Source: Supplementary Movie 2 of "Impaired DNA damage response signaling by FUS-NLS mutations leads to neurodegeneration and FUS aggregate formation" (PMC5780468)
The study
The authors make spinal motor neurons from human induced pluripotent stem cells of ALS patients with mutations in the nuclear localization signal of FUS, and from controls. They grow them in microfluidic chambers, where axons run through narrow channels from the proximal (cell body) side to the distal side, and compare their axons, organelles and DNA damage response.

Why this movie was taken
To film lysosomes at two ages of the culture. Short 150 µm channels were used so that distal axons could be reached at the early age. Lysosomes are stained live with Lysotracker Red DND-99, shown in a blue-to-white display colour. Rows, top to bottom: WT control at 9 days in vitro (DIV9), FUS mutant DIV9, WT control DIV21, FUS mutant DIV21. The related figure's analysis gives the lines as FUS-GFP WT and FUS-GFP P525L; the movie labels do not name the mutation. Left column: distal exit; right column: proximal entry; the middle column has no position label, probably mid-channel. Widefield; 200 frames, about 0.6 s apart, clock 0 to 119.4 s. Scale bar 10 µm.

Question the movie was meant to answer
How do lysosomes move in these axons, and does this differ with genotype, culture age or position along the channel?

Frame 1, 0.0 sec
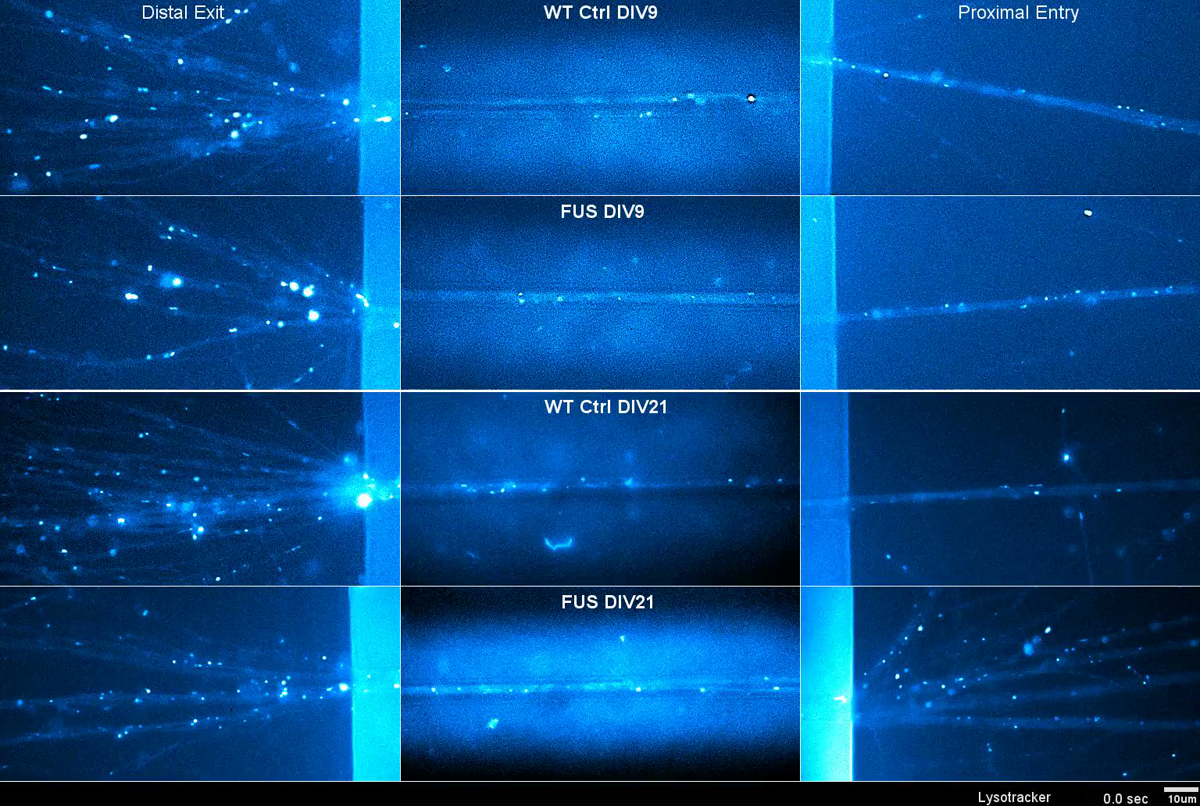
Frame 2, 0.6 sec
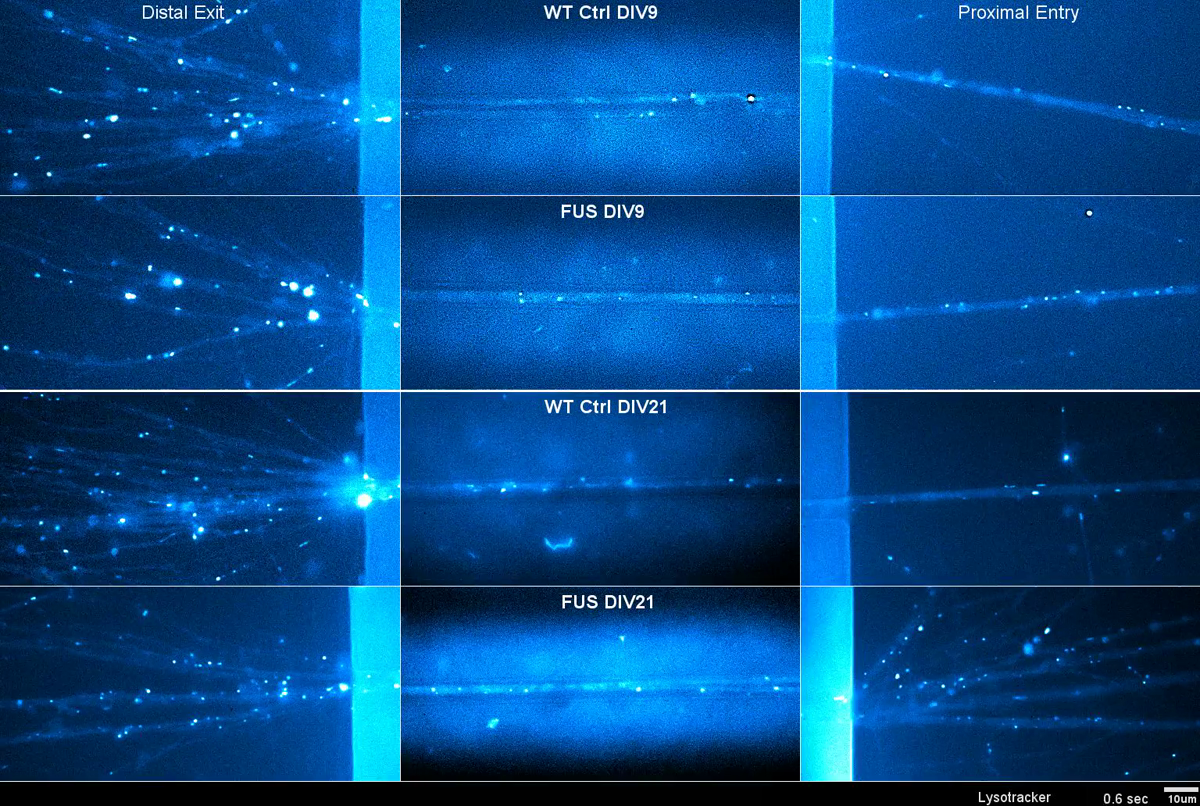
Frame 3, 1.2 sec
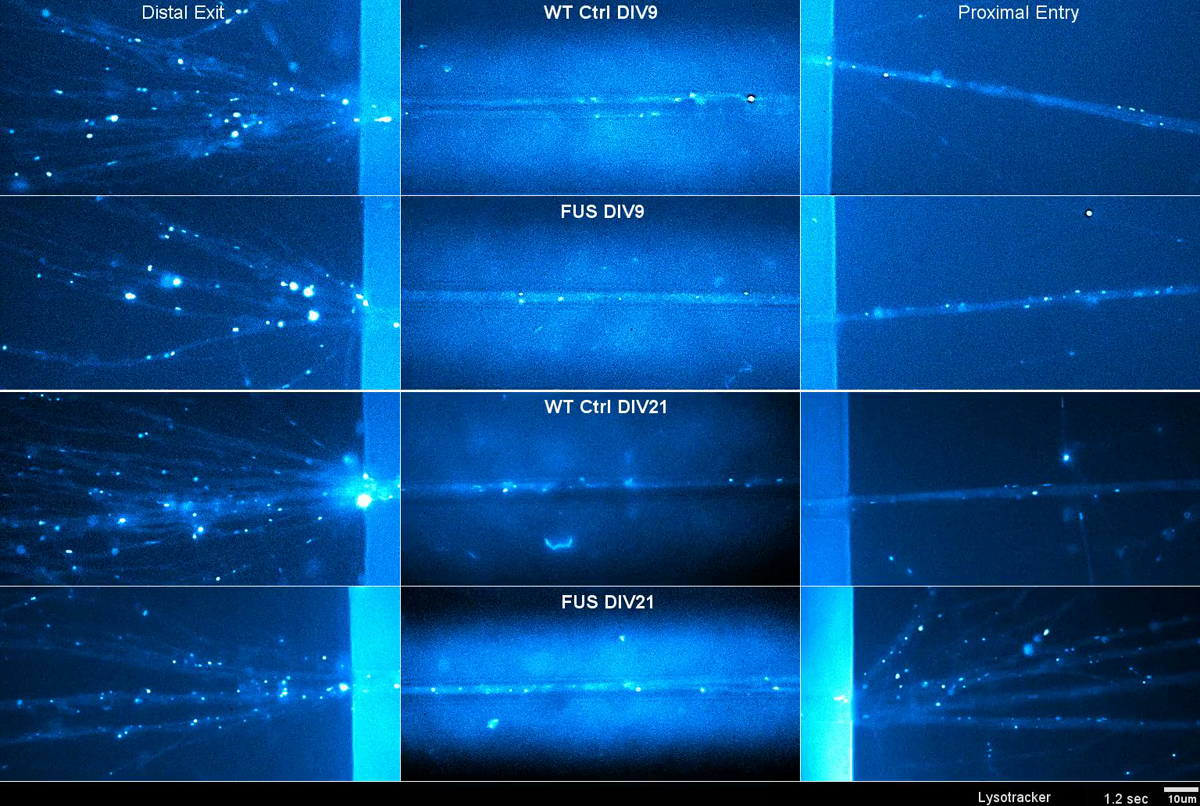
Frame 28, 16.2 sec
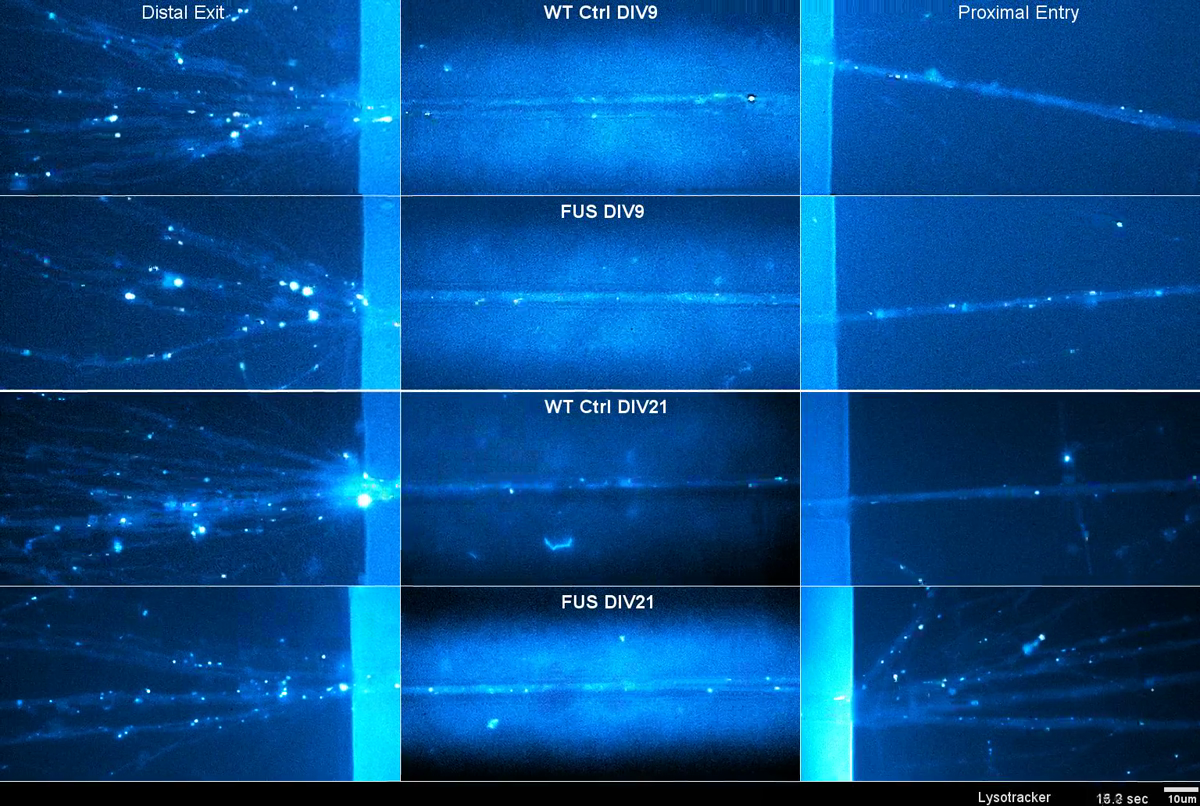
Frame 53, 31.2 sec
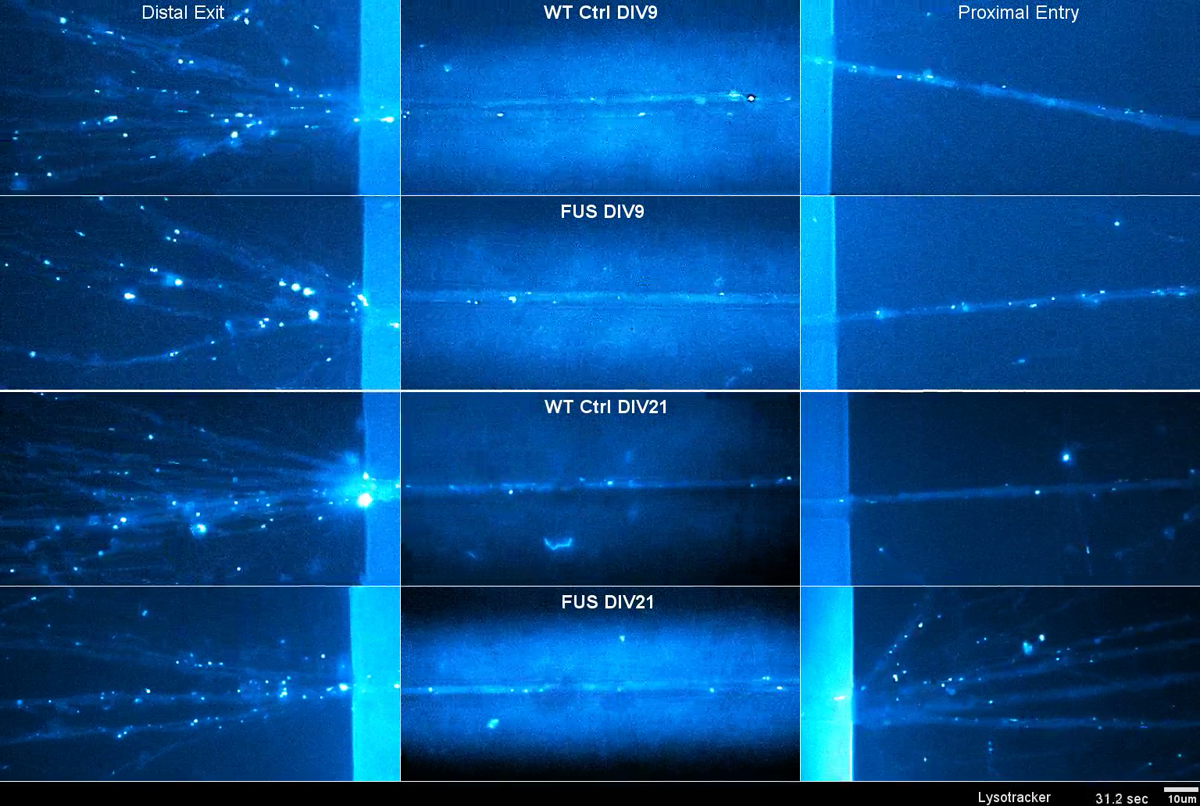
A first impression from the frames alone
Long runs continue at the DIV21 mutant's entry while its distal axons supply almost none. Seen: over successive 15 s intervals 82 to 96% of distal puncta keep their places and the notes count one distal track over 5 µm, against 31 at the entry, including a run of about 75 µm. The channel's bright organelles are parked and only faint ones run. Inference: the moving entry organelles cannot mainly come from the distal end. They must be loaded within the channel or near the soma, or belong to neurites that never enter the channel, since more neurites converge there than fit one channel. The first option means a boundary within one axon where transport fails. The second means the entry is not a true internal control for the same axons. The movie does not separate them, and the reading of a distal-only defect depends on it.

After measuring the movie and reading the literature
Mutant axon ends stall while entry lysosomes run
In the one 21-day FUS mutant row of this movie, lysosomes beyond the channel are almost frozen (3 runs over 5 µm) while many at the entry run toward the cell bodies (44 of 46 runs), but no axon is followed from one end to the other, so the two panels may not show the same axons.

The test this finding needs, following one axon from entry to exit, cannot be run on this movie. What follows rests on one mutant DIV21 row.

The contrast is real. Distal lysosomes barely move: 92% of puncta have a partner within 0.9 µm after 15 s, against 42-45% in the other three distal panels, and 88% against 43-45% with another threshold. The tracker finds 3 distal runs over 5 µm, 6 in the channel and 46 at the entry; the other distal panels give 46-67. Drift is negligible.

The entry runs are almost all retrograde: 44 of 46 go toward the soma. If both panels showed the same axons, this cargo would have to be loaded or remobilised upstream of the stalled ends.

That premise is weak. The mutant entry is a fan of neurites, the other three have one main bundle. Soma-ward crossings rise from 1-2 near the mouth to 8 some 45-60 µm away, as expected if many neurites never enter the channel. Against this, blur lowers counts near the mouth and several long runs start at or near it. Channel data decide nothing: WT DIV21 also has few tracks (4), and mutant channel persistence swings from 0.67 to 0.37 with the threshold.

Row labels are also insecure. Two of four Movie 2 entries, labelled DIV9, show the same neurites as Movie 1 entries labelled DIV21. At least one movie has a wrong age there. By eye, two distal fields carry other labels in Fig. 4a. The mutant DIV21 entry itself has no match, so its label is unverified, not refuted. I do not know the cause.

In other movies, FUS distal organelles are more static than distal controls in 3 of 3, but more static than their own proximal panel in only 2 of 3; Movie 5 FUS Mock is 0.69 at both ends.

The paper already reports distal arrest with normal proximal motility. It plots both positions for other chambers (Fig. 4e,f, Supplementary Fig. 2) but only the distal side for the 150 µm chambers. The nearest follow-up, PMC6233479, records directional ratios. I found no treatment of where entry organelles come from.

Conclusion: confirmed and mostly known. The first reader's doubt about the entry as a same-axon control is justified; a boundary within one axon is possible but untested. Sparse labelling of single axons would decide.

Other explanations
1. Transport boundary within each axon, with retrograde organelles loaded or remobilised upstream (about 0.25). For: a few runs in the channel; Movie 1 mutant DIV21 mitochondria persist 0.92 distal, 0.89 channel, 0.64 entry; the group describes a distal-only phenotype with proximal readouts inside channels. Against: no axon followed; WT21 also has few channel tracks; Movie 1 rows share the label problem.
2. Entry panel with wrong age or condition (about 0.15). For: the label conflict; by eye only, Fig. 4a shows Movie 2's 'FUS DIV9' distal field as 'Ctrl 21 DIV' and 'WT Ctrl DIV21' as 'FUS 9 DIV'. Against: neither source can be shown to be the wrong one, and this panel has no match.
3. Imaging or codec artefact (about 0.05). Against: distal noise 7.6 is below the other distal panels (9.4-12.9) and they show 46-67 runs in the same file. No spike-in test was made.
4. Entry panel is a mirrored exit: unlikely, since runs leave the mouth.
5. Distal axons detached from somata: untestable here. Fig. 2d plots few fragmented axons at 21 DIV.

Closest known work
PMC5780468 (source, opened): same distal arrest with normal proximal motility. Differs: no direction, no question of where entry organelles come from.
PMC6233479 (nearest other paper; opened, passages): same group, distal and proximal readouts in 900 µm chambers, records antero/retrograde ratio, proximal FUS trafficking stays physiological, dendrites absent from readout windows. Differs: readouts inside channels, not a fan outside the mouth; no supply argument in passages read.
PMC7918691 (opened, passages): repeats distal FUS defect; axon-only penetration documented for 900 µm grooves. Differs: C9ORF72 focus.
PMC12328293 (opened, passages): FUS H517D, more motile mitochondria, mostly retrograde. Differs: mitochondria, other mutation.
PMC5636840 (abstract only): FUS-ALS transport defects rescued by HDAC6 inhibition.
PMC11134632 (abstract only): 85% of moving autophagic vesicles retrograde, so the bias is not new.
Left as new: only the count that 44 of 46 entry runs are soma-ward while the distal panel supplies almost none, in one row.

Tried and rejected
Drift as cause. Mirrored entry panel. A first correlation across drug movies included text labels and gave false matches; label-free crops with time residuals identified shared recordings (same-time 0.81-0.99, no positive match of that size 60 frames later, negative pair 0.11 or less). Gate script crashed and was rerun. Channel matching between Movies 1 and 2 is uninformative, all straight bundles. Channel persistence dropped as evidence: 0.67 or 0.37 depending on threshold. Low channel track count dropped: WT21 is also low. Repeat across movies narrowed after Movie 5 FUS Mock showed no distal-proximal difference.

